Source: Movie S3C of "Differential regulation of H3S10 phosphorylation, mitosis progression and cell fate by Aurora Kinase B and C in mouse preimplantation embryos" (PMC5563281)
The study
The authors raise or lower Aurora kinase B (AurkB) or C (AurkC) in part of the early mouse embryo by injecting mRNA or siRNA, and examine cell division and cell fate.

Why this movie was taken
It belongs to a set comparing control, AurkB or AurkC overexpression, and AurkB or AurkC knockdown; this should be the AurkC overexpression embryo. One blastomere of a late 2-cell embryo received mRNAs for AurkC, H2B-mCherry (red, marks nuclei of the injected cell's daughters) and Oct4-paGFP (green, Oct4 fused to a GFP visible only after photoactivation). At the 4-cell stage a 405 nm laser activated the GFP in the nuclear region. Confocal z-series (2 µm sections) were taken every 10 min; the grey image shows the embryo. Single panel; printed clock 0.274 to 230.270 min. Scale bar 20 µm.

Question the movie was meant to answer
How does the photoactivated Oct4-paGFP signal in the nucleus behave over about 4 h when AurkC is overexpressed?

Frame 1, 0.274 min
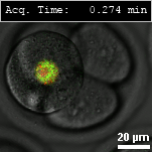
The system is a mouse embryo at the 4-cell stage, with three blastomeres visible in this view, still large, rounded and not yet compacted. Oct4, a transcription factor of the pluripotency network, moves between cytoplasm and nucleus, where it searches for and binds DNA. Earlier photoactivation work linked slower Oct4 exchange in some blastomeres to a greater contribution to the inner cell mass. AurkC is a chromosomal passenger kinase that phosphorylates histone H3 and guides chromosome segregation; excess kinase might alter how chromatin holds Oct4.

Because only Oct4 molecules hit by the laser fluoresce, the experiment follows a marked cohort. Newly made Oct4 stays dark, so a falling nuclear signal would reflect export, degradation, dilution or bleaching, while retention would suggest binding or slow exit.

The cell is now in interphase: H2B-mCherry fills a round nucleus about 15 µm across, with no condensed chromosomes. Activated Oct4 is strong throughout the nucleoplasm and barely detectable in the cytoplasm, so the cohort starts out nuclear. Oct4 is weaker in one rounded nuclear region, probably a nucleolus or the precursor body it matures from; in mouse embryos precursor bodies give way to functional nucleoli around the 2- to 4-cell transition (PMC11065130). The two other visible blastomeres show neither Oct4 nor H2B. Because H2B-mCherry needs no photoactivation, they probably come from the uninjected cell or have nuclei out of plane; the labelled cell's own sister is probably the hidden fourth blastomere.

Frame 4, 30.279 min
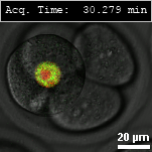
Over this half hour the cell stays in interphase and keeps its marked Oct4 in the nucleus. Oct4 intensity in the nucleus is essentially unchanged, and no clear cytoplasmic pool has built up; the small tilt toward H2B comes from a stronger H2B signal, not from weaker Oct4. Rapid loss of most of the cohort is therefore unlikely, but retention by DNA binding cannot be told apart from slow export, or from export balanced by re-import.

The nuclear outline widens from about 15 to 16 µm. A nucleus that imports protein and expands its chromatin could do this, but a fixed cohort of Oct4 should then become more dilute, and it does not. The nuclear edge, the Oct4-poor body and the unlabelled neighbours all sharpen over the same frames, so a section closer to the nuclear equator probably explains much of the widening. The rounded Oct4-poor region becomes better defined while H2B signal persists inside it. This fits a nucleolus or nucleolar precursor that excludes Oct4 but collects excess tagged histone, as overexpressed H2B does in nucleoli of other cells (PMC6165600); a compact chromatin domain is an alternative. Without a control, none of this can be assigned to AurkC.

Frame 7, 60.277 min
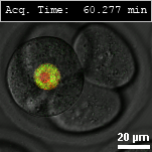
The cell stays in interphase and still holds most of its marked Oct4 in the nucleus an hour into the recording. Oct4 is only about 3% weaker than half an hour ago, while H2B is unchanged and the cytoplasm remains near background. If real, so small a loss could come from slow export followed by dilution through the much larger cytoplasm, from degradation or from bleaching; new H2B-mCherry is not what shifts the balance in this interval.

The Oct4-poor body, about 6 µm across, persists beside the nuclear centre. In other cells, unbound transcription factors cross a nucleus within seconds to minutes, so Oct4 has had ample time to fill a patch the laser simply missed. Lasting exclusion therefore supports a real compartment, probably the nucleolus or its precursor. The nucleus has nearly stopped widening, at roughly 16 µm, and H2B shows no chromosome condensation, so no sign of mitosis has appeared.

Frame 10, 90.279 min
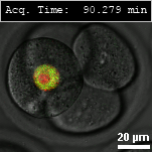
The cell remains in interphase, and its marked Oct4 has now begun a clear decline: nuclear Oct4 falls by about 8% in this half hour while H2B stays level. The fall is gradual across the time points, most of the cohort is still nuclear and the cytoplasm stays near background. The nucleus has levelled off at about 16 µm, so dilution by swelling cannot account for the loss; slow export, degradation and bleaching can. Bound and freely re-imported Oct4 would still look alike in what remains.

Oct4 and H2B separate slightly at the nuclear edge, where small H2B-rich, Oct4-poor patches appear; one, on the side facing the nearby cell margin, has been visible on and off since the start. These may be compact chromatin against the nuclear envelope that Oct4 enters or binds poorly, as heterochromatin does in other cells, but a slight focus difference between the channels could add to the effect. The larger Oct4-poor body keeps its size and position, consistent with a stable interphase compartment, and H2B shows no chromosome condensation.

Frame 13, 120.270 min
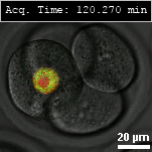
The cell is still in interphase, and its marked Oct4 keeps declining slowly rather than leaving the nucleus in a burst. Nuclear Oct4 drops by another 4 to 5%, mostly across the last two time points, yet it remains plentiful and the cytoplasm stays near background. H2B hardly changes, so the shift in balance comes from Oct4 itself. Slow export diluted into the large cytoplasm, Oct4 turnover and bleaching all remain possible. Two hours of substantial retention fits DNA binding or efficient re-import, but does not reveal AurkC's contribution.

The nucleus holds at about 16 µm, so swelling is unlikely to explain the weaker Oct4 by dilution. The Oct4-poor body persists, although its border looks less crisp, probably because the embryo has shifted slightly and the optical section cuts it differently. The H2B-rich patch at the nuclear edge also remains visible, possibly a lasting chromatin domain. H2B shows no condensed chromosomes, so mitosis has not visibly begun.

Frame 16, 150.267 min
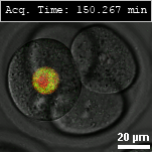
The cell is still in interphase at two and a half hours, and its nucleus retains much of the marked Oct4. Oct4 falls by only about 3% in this half hour, with no visible cytoplasmic pool. The slow decline has therefore not sped up, which fits binding or efficient re-import, although weak export spread through the cytoplasm would still be hard to see.

The nucleus is now near 17 µm and H2B shows no condensed chromosomes. The Oct4-poor body persists off-centre, so the presumed nucleolar compartment has not dispersed. The H2B-rich patch at the nuclear edge has become indistinct by 140 minutes, which weakens my earlier reading of a lasting chromatin domain; it may have moved out of the section. The labelled blastomere's border toward one neighbour, convex at the start, now runs longer and straighter along it. Stronger adhesion or changed cortical tension could flatten the contact, but rotation of the embryo would look similar, and the cells neither compact nor divide.

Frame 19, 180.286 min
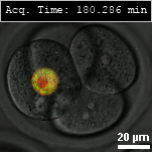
The cell remains in interphase at three hours, and its nucleus still holds much of the marked Oct4. Oct4 itself is nearly steady across this half hour; the slight further tilt comes partly from a stronger H2B signal, perhaps new H2B-mCherry. The cytoplasm stays near background, so any loss remains gradual. Long retention still fits DNA binding or efficient re-import.

In one unlabelled neighbour, two round bodies, each about 4 to 4.5 µm wide, draw close together and are replaced between 170 and 180 minutes by a single body of nearly 6 µm. They are probably nucleoli or nucleolar precursors that have fused, since the larger body roughly matches their combined volume; one slipping out of focus is the alternative. Such bodies behave as liquid droplets, and small ones fuse into one in mouse zygotes (PMC6101414). The Oct4-poor body in the labelled nucleus keeps a rounded outline of about 6 µm; its similar size supports a nucleolar identity. The labelled nucleus stays near 17 µm, and H2B shows no condensed chromosomes, so mitosis has not visibly begun.

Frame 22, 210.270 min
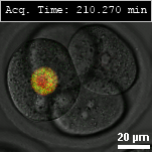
The cell is still in interphase at three and a half hours, and its nucleus retains much of the marked Oct4. Oct4 is about 5% weaker than at three hours and looks grainier in the nucleoplasm, with no cytoplasmic pool rising above background, so the slow decline continues. The graininess probably reflects noise in a fading signal more than new Oct4 clustering.

The Oct4-poor body keeps its place but loses its crisp border from about 190 minutes. Its outline has now sharpened and blurred more than once, which favours changes in optical section over disassembly of the presumed nucleolar compartment. A small H2B-rich spot in the nucleoplasm beside it is present through this interval, possibly a compact chromatin domain. The single larger body in the neighbour also remains through these frames, which favours fusion over a brief focus change. The labelled nucleus stays round at about 17 µm. H2B shows no condensed chromosomes, so mitosis has not visibly begun.

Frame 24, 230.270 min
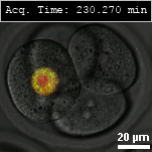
The cell ends the recording in interphase, and its nucleus still holds much of the Oct4 marked nearly four hours earlier. Oct4 is almost steady in these last 20 minutes and no cytoplasmic pool appears. Over the whole movie, however, nuclear Oct4 intensity has fallen by about a quarter, almost all of it after the first 40 minutes and in small steps without a burst. This fits a cohort held by DNA binding or efficient re-import and lost slowly. Slight nuclear enlargement may dilute some of the signal, and turnover, export and bleaching still blur the true rate of exit; only control embryos could show whether AurkC changes it.

The Oct4-poor body persists at about 6 µm, consistent with a stable nucleolar compartment, and the H2B-rich spot beside it is still present at the end, if somewhat changed in shape. The large round body in one neighbour fades over these frames, probably as it leaves focus. The nucleus ends at about 17 µm with no condensed chromosomes, and no blastomere visibly divides or compacts.

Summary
Oct4 shuttles between cytoplasm and nucleus and binds DNA. Photoactivation marks only the Oct4 molecules the laser hits, so their later signal reflects binding, export, re-import and turnover. At 0.274 min, one labelled 4-cell-stage blastomere holds its marked Oct4 throughout an interphase nucleus about 15 µm wide, outlined by H2B-mCherry. By 40 min the nucleus measures about 16 µm and a rounded Oct4-poor body, probably a nucleolus or its precursor, is clear inside it; Oct4 intensity has not changed. From then to 230 min Oct4 intensity falls gradually by about a quarter, with no burst of loss and no visible cytoplasmic pool. The Oct4-poor body persists at about 6 µm, and the nucleus ends at about 17 µm. In a neighbour, two round bodies become one between 170 and 180 min. The labelled blastomere's border straightens along a neighbour from about 120 min, through adhesion, cortical tension or embryo rotation. H2B shows no condensed chromosomes, and no visible blastomere divides or compacts. The marked cohort therefore stays largely nuclear for nearly four hours, probably through DNA binding, slow export or efficient re-import.

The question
The movie answers the question partly. In this presumed AurkC-overexpressing cell, nuclear Oct4 is steady for about 40 min, then declines slowly, by roughly 8% per hour, fastest between 60 and 90 min. From 60 to 120 min H2B and nuclear width are level, so neither new H2B-mCherry nor dilution explains that fall; later, slight enlargement to 17 µm may dilute Oct4. Export, degradation and bleaching remain possible: a quarter of the cohort spread through a cytoplasm more than twenty times larger would barely show.

In the companion movies, identified by file order, the control nucleus loses about 36% of its Oct4 intensity, the AurkB-overexpressing one about 70%, the AurkB-knockdown one about a third and the AurkC-knockdown one about two thirds. This cell therefore retains Oct4 at least as well as the control and shows no accelerated loss. Relative to H2B, its fall (about 38%) matches the control's, so better retention than control is not established. One embryo per condition, with display levels that may differ, cannot show an AurkC effect.

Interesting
The Oct4-poor body contains H2B at or slightly above the nucleoplasmic level throughout. Smaller Oct4-poor, H2B-containing regions also appear in the control, so the feature does not need extra AurkC. Overexpressed H2B enters nucleoli in other cells (PMC6165600), so a nucleolar compartment holding excess histone is likely, but compact chromatin is possible. I am confident that Oct4 is reduced there, but unsure of its identity. Nucleolar and DNA staining, with a lower H2B-mCherry dose, would test this.

The nucleus widens mainly in the first 40 min, yet the fixed Oct4 cohort does not become more dilute, and the nuclear edge sharpens at the same time. A section moving toward the equator probably explains much of this early widening; real growth is possible, and I am only moderately sure. Measuring nuclear volume from the z-series would separate these and correct Oct4 for dilution.

Two bodies of about 4 to 4.5 µm in an unlabelled neighbour become one of about 6 µm, close to their combined volume. This is probably fusion of nucleoli or their precursors, as liquid-like precursors do in zygotes (PMC6101414), in a cell with no visible label. Confidence is moderate, because one body could have left focus. A nucleolar marker followed through the whole z-series would settle it.

